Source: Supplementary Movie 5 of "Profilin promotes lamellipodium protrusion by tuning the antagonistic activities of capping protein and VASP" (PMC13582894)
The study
The authors use CRISPR/Cas9 to disrupt genes for actin regulators in B16-F1 mouse melanoma cells, including profilin 1 (Pfn1), an actin monomer-binding protein, and examine what this does to lamellipodia, the flat protrusions at the edge of migrating cells that contain branched actin networks.

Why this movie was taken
It is a FRAP (fluorescence recovery after photobleaching) experiment. Cells transiently express EGFP-tagged actin (shown in grey). EGFP-actin in the lamellipodium is bleached with a 405 nm laser and the same region is then followed. Four panels, left to right: wild-type B16-F1, then three independent Pfn1 knockout clones, Pfn1-KO#6, #10 and #20. In each panel the cell lies to the left and the black area to the right is outside it. Widefield fluorescence; the methods give recording at 0.5 Hz (one frame every 2 s) with 300 ms exposure. The printed clock runs from 0 to 50 s. Scale bar 2 µm.

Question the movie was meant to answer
How does actin fluorescence in the lamellipodium behave after bleaching in cells with and without Pfn1?

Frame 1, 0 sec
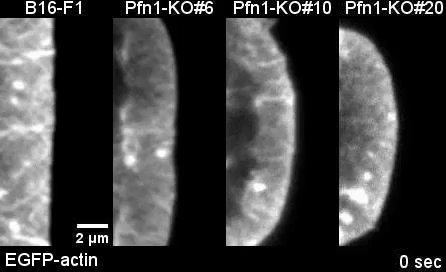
A lamellipodium is a thin sheet of branched actin that a melanoma cell builds against its front membrane. In cells generally, Arp2/3 complex nucleates the branches, and formins and Ena/VASP proteins help elongate barbed ends facing the membrane. The network flows rearward as it grows and is disassembled behind, returning monomers to the pool. Profilin 1 binds ATP-actin monomers and delivers them to barbed ends while suppressing spontaneous nucleation. Bleaching will mark the existing EGFP-actin, so that unbleached subunits entering the network report where and how fast it assembles, and the dark filaments report its rearward flow and turnover.

The cells appear to be in their pre-bleach state, since EGFP-actin runs unbroken up to the edge in all four. The wild-type cell has a broad, dense meshwork crossed by bundles reaching the edge, probably microspikes, with bright puncta behind that may be endocytic or vesicle-associated actin. All three knockout cells still hold an actin-rich, smooth-edged protrusion, so losing Pfn1 does not abolish these structures. Clones #6 and #10 show a band a few micrometres deep with darker regions behind, and fewer clear bundles. Brightness cannot be compared as filament density, because transient expression varies between cells. A single frame says nothing yet about assembly rate.

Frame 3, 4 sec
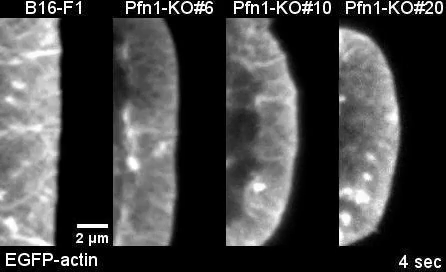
No dark zone has appeared, so all four cells are still unbleached and this interval serves as a baseline for protrusion. The wild-type cell is pushing its front forward: the edge advances roughly 0.4 µm in 4 s, about 6 µm/min, along most of the visible front. The upper bundle still reaches the advancing membrane, so its filaments are probably elongating at their tips in step with the surrounding network. Assembly at the membrane must therefore be outpacing any rearward flow.

The three Pfn1 knockout edges creep forward only about 0.1–0.15 µm, close to what can be resolved here. Slower monomer delivery to barbed ends could explain this, but so could faster retrograde flow; the bleach should help separate them. Actin is not frozen without Pfn1, though: in clone #6 the bright spot near the edge dims and spreads into a short streak, while an older actin structure a few micrometres behind moves about 0.2 µm toward the edge, and the bright cluster in clone #20 breaks up, probably through local disassembly or remodelling.

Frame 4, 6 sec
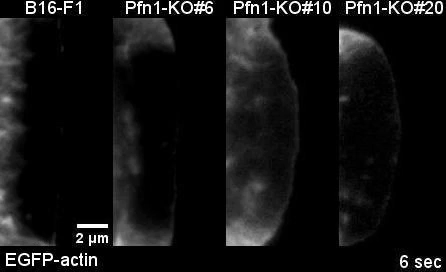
The laser has now erased the EGFP signal from actin at the front of each cell. The filaments themselves are presumably still there, since no edge has collapsed. The wild-type cell and clone #6 are dark for roughly 2–2.5 µm behind the membrane, clone #20 keeps only faint puncta, and clone #10 is bleached less completely, so its later signal must be judged against a higher starting level.

A thin line of EGFP-actin already marks the edge: very faint and patchy in wild type, where two spots sit near the tips of the former bundles, and more continuous in clones #10 and #20. It is probably the first unbleached monomers joining barbed ends at the membrane, since monomers can diffuse in within seconds, but residual unbleached actin could contribute. The stronger knockout rims therefore do not show faster assembly. Whether this line widens rearward will report the rate of network growth and flow.

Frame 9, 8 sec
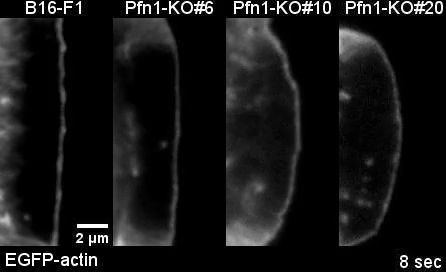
All four cells are adding unbleached EGFP-actin at the front membrane. In 2 s the wild-type rim has gone from a few faint spots to a continuous line, with small thickenings where bundles probably reach the edge, and the knockout rims have brightened and become more continuous. This gain argues against residual unbleached actin as the main source of the rim. The network just behind stays dark, so older filaments have not visibly exchanged subunits: assembly is concentrated at barbed ends facing the membrane, and this polarity survives loss of Pfn1. Monomers therefore still reach those ends without profilin 1, perhaps directly or through another profilin.

The rims are only about 0.3 µm wide, close to optical resolution, so their similar width does not yet show equal growth rates.

Clone #6 has regained a spot behind its edge, and several puncta have sharpened in clone #20. These are probably small sites of local assembly, possibly endocytic or vesicle-associated, separate from the lamellipodial front.

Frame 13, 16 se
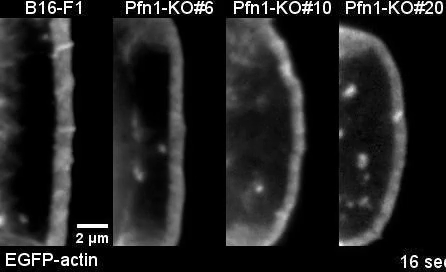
Unbleached actin is entering the network at the membrane and is pushed away from it as newer actin is added behind the front, so the rim has become a band with a sharp rear boundary. This is treadmilling: the old network beyond that boundary stays dark, with little subunit exchange along its filaments.

The wild-type band reaches about 1.0–1.15 µm, against 0.8–0.95 µm in clone #6 and only 0.7–0.75 µm in #10 and #20. Since 8 s, the wild-type cell has thus assembled about 0.8 µm of network (near 6 µm/min), clone #6 0.5–0.65 µm (4–5 µm/min) and the other two about 0.4 µm (3 µm/min). The wild-type edge advances about 0.55 µm, slower than before the bleach, and the knockout edges about 0.25–0.35 µm. The band's rear boundary drifts back about 0.3 µm in wild type, 0.35 µm in clone #6 and 0.2 µm or less in #10 and #20, so rearward flow is not generally faster without Pfn1. This favours slower network growth at the membrane, probably through less efficient monomer delivery to barbed ends, though each panel is one cell.

Two wild-type microspikes lengthen with the band, keeping tips at the membrane. Puncta in clone #20 brighten behind the front, showing separate local actin incorporation.

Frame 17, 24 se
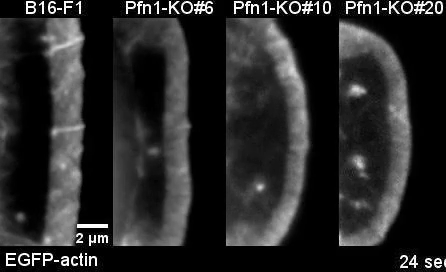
Wild-type cells keep a clear lead in building network at the membrane. The labelled band grows from about 1.1 to 1.85–2.1 µm in wild type, from about 0.9 to 1.5 µm in clone #6 and from about 0.7 to 1.2 µm in #10 and #20, roughly 6.5–7 µm/min against 4.5–5 and 3.5–4. The wild-type edge advances about 0.65 µm, the knockout edges about 0.3 µm. Rear boundaries retreat about 0.25 µm in wild type, 0.35 µm in clone #6 and 0.2–0.3 µm in the others, so rearward flow may take a slightly larger share of assembly in clone #6.

A bright spot within the wild-type band drifts back about 0.25 µm, like the boundary, as expected for one coherent network moving while new actin is added in front.

Both wild-type microspikes now span the band, probably elongating at their tips. Clone #6 starts a short bundle at its edge, so bundling does not strictly need Pfn1. Behind its band, the separate actin spot moves about 0.6 µm inward, faster than the boundary, toward an older actin structure that itself advances about 0.25 µm; the spot is probably pulled as well as carried. Older network remains dark in wild type and clone #6; a faint haze creeps up behind clone #20's band, which could be diffusing monomers or some subunit exchange.

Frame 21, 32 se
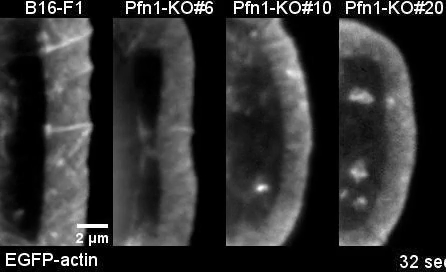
Wild-type cells again assemble actin faster than the knockouts, at much the same rates as before. The wild-type labelled band grows from about 2.0 to 2.9 µm (near 7 µm/min), clone #6's from 1.5 to 2.1 µm (4.5 µm/min) and those of #10 and #20 from about 1.2 to 1.7–1.85 µm (about 4 µm/min). The wild-type edge advances about 0.5 µm, the knockout edges 0.2–0.3 µm. Wild-type network also drifts back at least as far as knockout network (0.35–0.45 versus 0.2–0.45 µm), so faster flow no longer looks a likely contributor in clone #6; slower assembly at the membrane explains the lag better.

In wild type, an oblique bundle forms and its front end converges on the lower microspike's tip, probably as neighbouring filaments are gathered and crosslinked. Clone #6's short bundle lengthens to about 1–1.5 µm. The spot behind its band drifts up to the older actin structure and dims to a faint link between that structure and the band, probably by local disassembly or merging.

The band's rear boundary softens in clones #10 and #20, perhaps because older labelled filaments are being disassembled or exchanging subunits.

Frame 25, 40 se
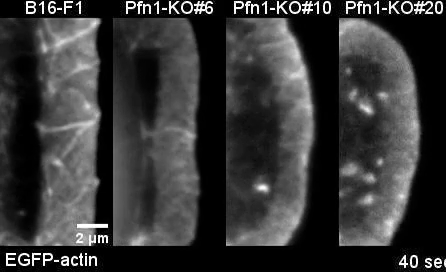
Wild-type cells still build lamellipodial network fastest. Their labelled band grows from about 2.9 to 3.7 µm (near 6 µm/min), as the edge advances about 0.5 µm and the rear boundary retreats 0.3–0.4 µm. Clone #6 gains about 0.5 µm (near 4 µm/min) and clone #10 only 0.3–0.4 µm. Clone #10's front comes to a halt along its central part, so its new network now feeds rearward drift and not protrusion. Clone #20's rear boundary is too diffuse for a reliable rate, so band width there increasingly mixes growth with disassembly or subunit exchange.

In wild type, the oblique bundle and lower microspike remain joined at the membrane, forming a V, and their shared tip slides about 0.7 µm along the membrane, mostly after 36 s. Another bundle nearby thickens, probably as crosslinkers gather neighbouring filaments. Clone #6's bundle extends inward to span most of its band and meets the older actin structure behind it. Tip growth with rearward flow could largely explain this, perhaps helped by recruitment of band filaments. Clone #10 also shows short bundles near its edge.

Clone #20's puncta split and reshape; the one nearest the band drifts about 0.6 µm inward, probably carried by network flow.

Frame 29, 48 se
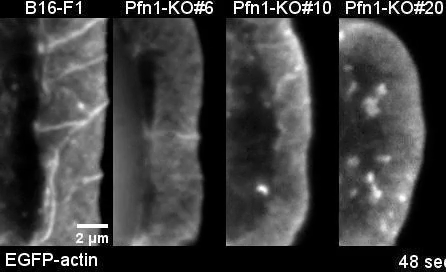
Wild-type lamellipodial network still grows fastest but is slowing: its labelled band gains about 0.65 µm to reach 4.3 µm (5 µm/min), with most of the gain coming from 0.4–0.5 µm of edge advance. Clone #6 gains about half as much (0.3–0.4 µm), split roughly equally between protrusion and rearward drift. In clone #10 the central front draws back by about 0.1–0.15 µm while the band's rear moves back 0.2–0.3 µm, so what is assembled there is taken up by flow and gives no protrusion. Since 8 s, average assembly is about 6 µm/min in wild type, against 4 in clone #6 and just under 3 in clone #10. Clone #20's edge still advances about 0.3 µm but its rear boundary is unreadable.

The wild-type V becomes a Y as its shared tip slides another 0.7 µm along the membrane. Other bundle tips slide the same way, yet a bright spot in the network beside the Y moves almost straight rearward, so the slide fits oblique filaments elongating and zippering better than sideways flow of the whole network. Behind it, from about 42–44 s, a bundle brightens parallel to the front, probably gathered from microspike rear ends; myosin II contraction could contribute. Clones #6 and #10 carry a few bundles across their bands, so bundling is still possible without Pfn1, if sparse.

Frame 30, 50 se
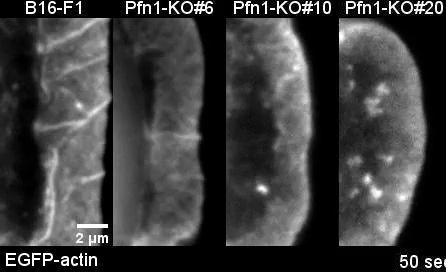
The wild-type network is still treadmilling: in these 2 s its edge advances about 0.1–0.15 µm, while a bright spot inside the band moves rearward 0.15–0.2 µm, so new actin must still be filling in at the membrane. Clone #20's edge gains a little under 0.1 µm; changes in #6 and #10 are near the resolution limit.

The shared tip of the wild-type Y slides another 0.2 µm or so along the membrane, as expected for obliquely oriented filaments elongating at their tips. Its arm toward the edge-parallel bundle is now very faint, so that link is probably being disassembled or pulled apart, while the bundle itself persists. Clone #6's bundle still reaches its edge.

At 50 s, all four cells have rebuilt a labelled front from the membrane inward, though wild type still keeps a dark strip of older network behind it. Without Pfn1, the site and direction of assembly persist, but growth is slower where measurable, most plausibly through less efficient barbed-end elongation. One cell per line cannot show how much this varies.

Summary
A lamellipodium is a treadmilling sheet: actin subunits join barbed ends at the front membrane, and the network moves rearward relative to that edge as it protrudes. At 0–4 s all four cells had an actin-rich front, with the wild-type edge advancing fastest. By 6 s the laser had bleached the EGFP-actin there, less completely in clone #10. By 8 s unbleached actin had formed a thin rim at every membrane, while the older network behind stayed dark.

From 16 to 50 s the rims widened into bands, with little sign of subunit exchange in the older network except possibly in clone #20, where a haze rose behind the band. By 50 s the band was about 4.4 µm deep in wild type, 3.0 µm in clone #6 and 2.2–2.3 µm in clone #10, whose central front had stalled by 40 s and then drew back slightly; clone #20's rear boundary had blurred by 40 s. From about 28 s wild-type bundles converged and merged, and clone #6 extended one bundle across its band.

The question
Lamellipodial actin recovers from the membrane rearward in all four cells, so the site and polarity of assembly do not require Pfn1 (6, 8, 16 s). Recovery is slower without it. From 8 to 32 s, when every band can be measured, the labelled network grew at 6–7 µm/min in wild type, about 4.5 in clone #6 and 3.5–4 in #10 and #20. To 48 s the averages were about 6, 4 and just under 3 in wild type, #6 and #10. Slower barbed-end elongation is the likeliest cause. Other work estimates that about three quarters of lamellipodial actin enters through profilin and membrane-bound polymerases (PMC11974892), and losing the polymerases of the Ena/VASP family slows the network by about 22% in this cell type (PMC7239657).

The movie answers partly: the pattern is clear, and the speed difference is consistent in all three clones until 32 s. It shows one cell per line, clone #20 cannot be measured late, and expression and bleach depth vary, so brightness does not report filament density.

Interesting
1. The missing assembly appears mainly as lost protrusion. Rear boundaries moved back about 1.1–1.5 µm by 50 s in wild type and clones #6 and #10, while the wild-type edge advanced 2.6–2.8 µm, about twice as far as #6 or more. Flow may be set separately, by myosin or adhesion. The wild-type edge also slowed from about 6 to 4 µm/min after the bleach, so light damage could narrow the difference. Moderately sure; test with speckle microscopy, with and without blebbistatin, in many cells.

2. Wild-type bundles converge from a V to a Y (36–48 s) as their shared tip slides over 1 µm along the membrane, and an edge-parallel bundle appears from about 42–44 s. A network spot beside the Y moves almost straight rearward, so the tip probably slides by oblique elongation. Microspikes may zipper and feed contractile arcs. The rearrangement is clear, its mechanism a guess; image fascin, VASP and myosin II together.

3. In clone #6 an older actin structure behind the lamellipodium moves forward about 1 µm by 24 s, keeping pace with the edge, while the band drifts back toward it, so the dark old network between them narrows. That network may be disassembling at the lamellipodium's rear. The motion is clear, the disassembly inferred; test with photoactivatable actin and cofilin imaging. Clone #20's recovering puncta are also clear but unidentified; test with clathrin or WASH markers and CK-666.

